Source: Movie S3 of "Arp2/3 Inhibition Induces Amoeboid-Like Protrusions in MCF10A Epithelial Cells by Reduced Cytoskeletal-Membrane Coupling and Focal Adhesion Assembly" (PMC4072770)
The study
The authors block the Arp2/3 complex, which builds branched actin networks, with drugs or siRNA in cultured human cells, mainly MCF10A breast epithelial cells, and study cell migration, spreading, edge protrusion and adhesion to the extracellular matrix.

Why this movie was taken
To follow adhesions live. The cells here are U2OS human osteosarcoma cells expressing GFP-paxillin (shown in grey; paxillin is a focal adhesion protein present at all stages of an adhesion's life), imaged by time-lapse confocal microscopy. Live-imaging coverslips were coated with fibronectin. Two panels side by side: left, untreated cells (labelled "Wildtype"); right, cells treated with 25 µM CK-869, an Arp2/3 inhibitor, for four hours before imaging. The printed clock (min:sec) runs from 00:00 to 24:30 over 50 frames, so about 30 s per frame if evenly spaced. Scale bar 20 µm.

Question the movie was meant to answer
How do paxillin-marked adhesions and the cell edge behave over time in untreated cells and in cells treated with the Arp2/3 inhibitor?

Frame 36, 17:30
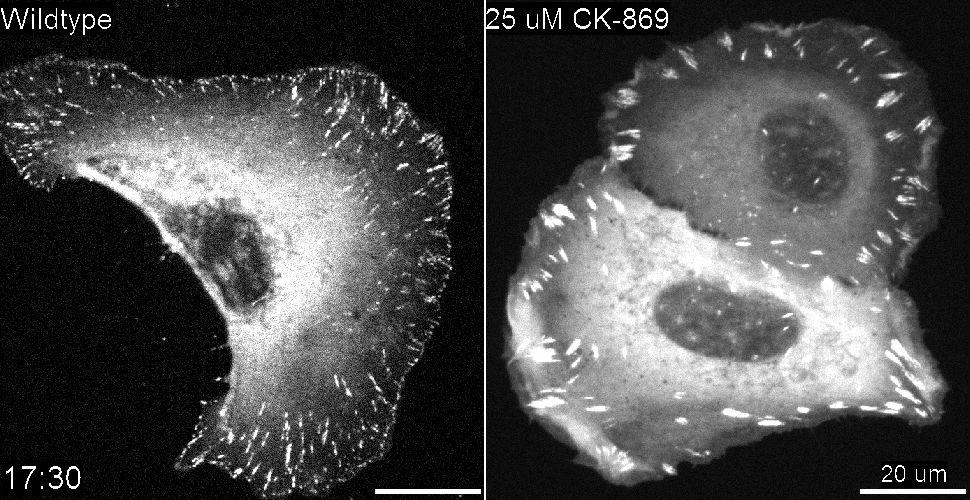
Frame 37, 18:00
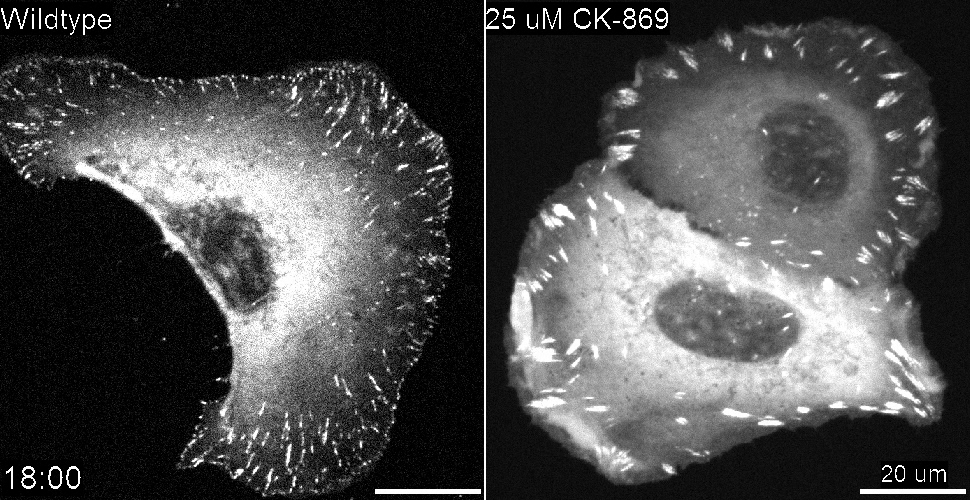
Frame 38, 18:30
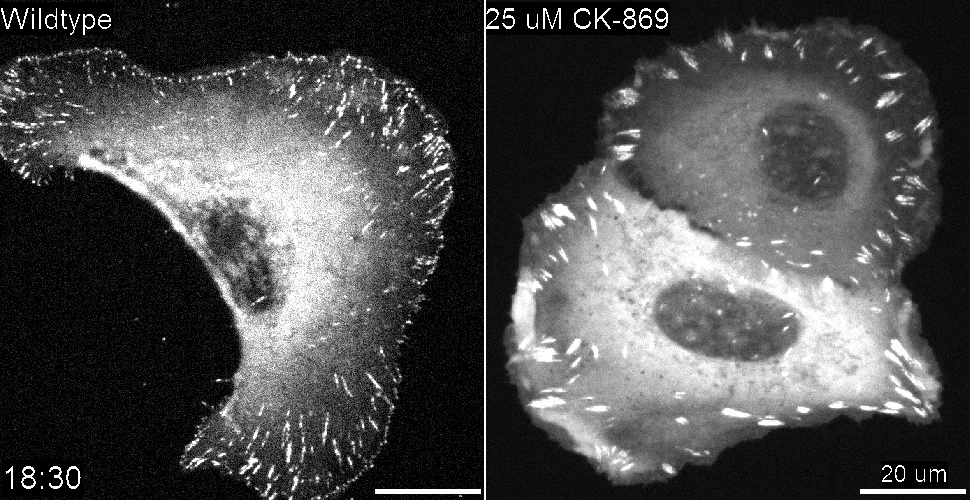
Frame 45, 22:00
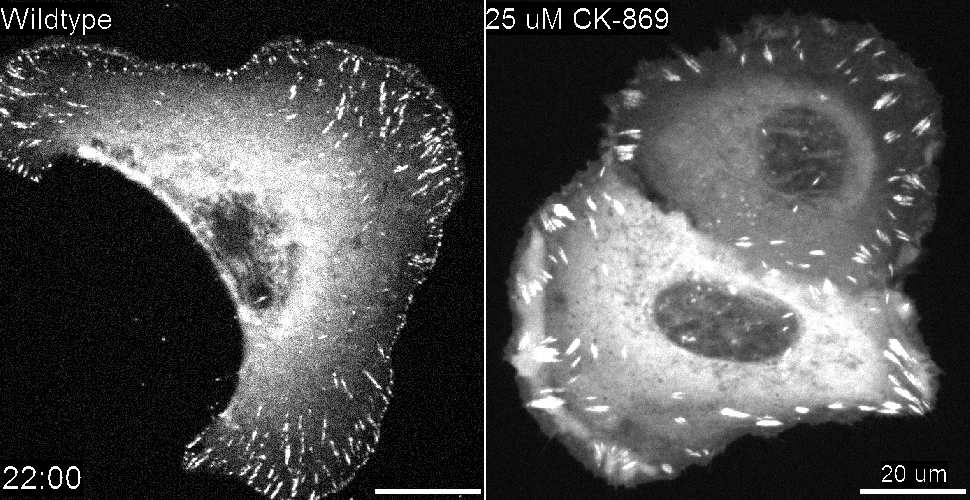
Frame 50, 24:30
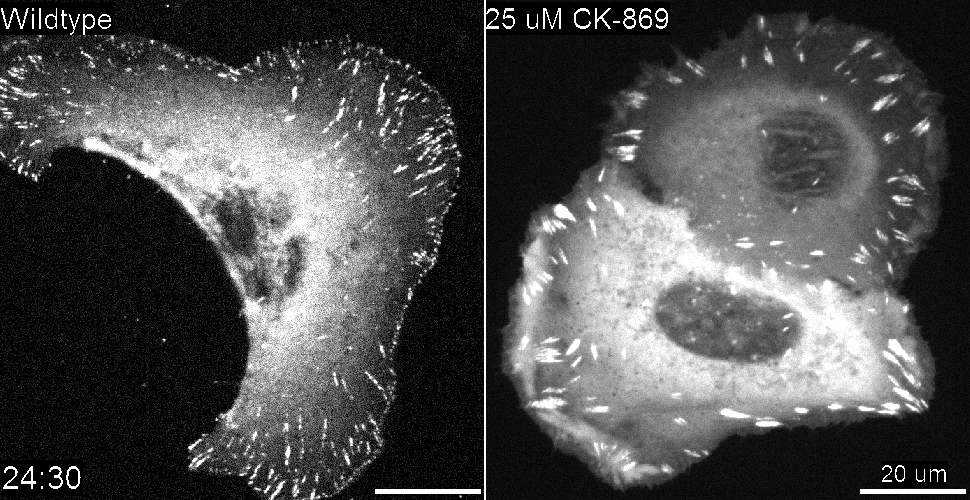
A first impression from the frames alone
The nuclear profile breaks into several paxillin-poor lobes late in rear retraction. Seen: the single dark nuclear profile narrows as the rear margin advances. From about 19:30-22:00 a separate dark crescent appears on its frontward side, and by 24:30 it is as dark as the nucleus. A greyer third patch lies above it, with brighter strips between. Inference: the nucleus may be folding or lobing, or it may be saddle-shaped so that one optical plane cuts it twice with cytoplasm wedged beneath. A herniation, or a vacuole or other organelle that excludes paxillin, is also possible. The lobe forms on the side away from the advancing margin, so direct contact with that margin is not a simple explanation. The background says nothing about the nucleus.

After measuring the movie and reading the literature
Nuclear shadow splits as cell rear advances
In one untreated cell, the dark outline of the nucleus in a thin optical slice near the cell's underside splits into patches as the rear of the cell advances; this may mean that the underside of a single nucleus has become uneven or tilted, but there is no DNA label to show it.

What cannot be tested comes first. There is no DNA or lamina label, no z-stack and only one untreated cell, so neither the identity of the lobes nor their cause can be settled.

What is seen: the nucleus excludes GFP-paxillin and appears as a dark shadow. In this cell (1 of 1 untreated) it is one compact patch to frame 37 while the rear advances. By frame 50 it has a main body, a crescent about 12 µm long on the frontward side and a greyer patch. The crescent darkens smoothly from 184 at frame 43 to 89 at frame 50. With the cell-edge rim left out, solidity falls from about 0.9 to 0.6 at threshold 130; at threshold 150 the fall is smaller and the pieces still touch. The observation is confirmed.

One correction: the untreated panel skips about 2-3 minutes between frames 37 and 38 while its clock does not. The rear margin jumps 13-20 pixels and the adhesion pattern changes as much as in five or six frames. The onset is therefore partly hidden; the crescent's darkening comes later.

What it probably is: one nucleus with an uneven or tilted underside, cut twice by a slice near the cell's underside. A fixed paxillin bar lies within the shadow, and the strip between lobes is intermediate in brightness, as a thin layer of cytoplasm below lifted nucleus would be. Crescent and main body keep nearly the same distance.

What speaks against it: extrapolating the nuclear front matches the crescent's outer edge at frame 50 under one fit (302-303 against 303), but is 7-8 pixels off at frame 43, and a later fit gives 295-296. A hold-out test missed by 15 pixels. The crescent's inner edge is fixed while the margin moves. Interior contrast falls by about a quarter although front adhesions stay sharp, so a local height or focus change may contribute. A paxillin-free organelle also remains possible.

Neither of two treated nuclei splits, but one becomes striped and about 22% smaller in profile without rear retraction. A tie to retraction is thus not shown. The two other movies opened cannot test it.

The passages searched and Figs 1, 4 and 5 do not report it. The nearest opened paper already describes nuclei shaped by moving cell boundaries and indented by ventral fibres; indented and grooved nuclei are also known. What is left is one unlabelled instance, of low interest.

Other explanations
Deep fold or true lobing through the whole nuclear thickness: about 15%. For: solidity falls from about 0.9 to 0.6 and two lobes are equally dark. Against: the strip is intermediate in brightness; no z data.

Focus drift or nuclear rise over an otherwise unchanged nucleus: about 12%. For: nuclear body lightens across the cut; interior contrast falls from 57 to 42 and the ventral bar dims. Against: front adhesion contrast is flat (111-116); a uniform rise would not darken the front rim.

Vacuole, other organelle or cluster that excludes paxillin: about 11%. For: forms almost in place, equally dark, separated by a brighter strip, inner edge fixed. Against: grey level close to the nucleus, and it grows from a faint rim (about 190 against 222-225 outside at frames 40-42). Neither is decisive.

Herniation: about 2%. Broad rim, no narrow bud or neck seen.

Splice as cause of the lobes: low. The cut at 37-38 is real and hides part of the onset, but the crescent darkens smoothly at frames 43-50.

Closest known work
Nearest, opened: PMC8730821 (passages). Review: moving cell boundaries reshape a compliant nucleus through intervening cytoplasm, folds store excess lamina area in rounded nuclei, and nuclei pressed on ventral stress fibres are indented. Same: boundary motion with nuclear reshaping; basal indentation. Left as new: only the particular sequence in one cell, a paxillin-poor crescent appearing frontward as the rear advances; its nuclear identity is not proven.

PMC10308086 (opened, a check, passages): geometric model including deep nuclear indentations by microposts. Differs: external posts, no rear retraction.

PMC7590159 (opened, a check, passages): vimentin-associated grooves in MEF 3T3 nuclei. Differs: mouse fibroblasts, vimentin, not tied to retraction.

PMC4377574 and PMC9376816 (search openings only, not opened): invadopodia or slender obstacles indent nuclei.

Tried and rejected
Duplicate frames: none. Stage shift at the cut: rejected, debris stays within 1 px. Bleaching or saturation: cell mean 112-120, about 3% saturated throughout. Background rises from 2 to 10, too small for a 100-level darkening. Global focus loss: not supported by front adhesions, but local interior contrast loss is not excluded. Crescent arriving from elsewhere: not seen. My first front-edge trace (80% threshold) jumps between inner and outer rims and overstated the match; replaced by half-contrast edges. My first solidity measure included the cell-edge rim; replaced. A check and 10 values for those two measures are withdrawn as evidence. A display change at treated frame 32 is unrelated.

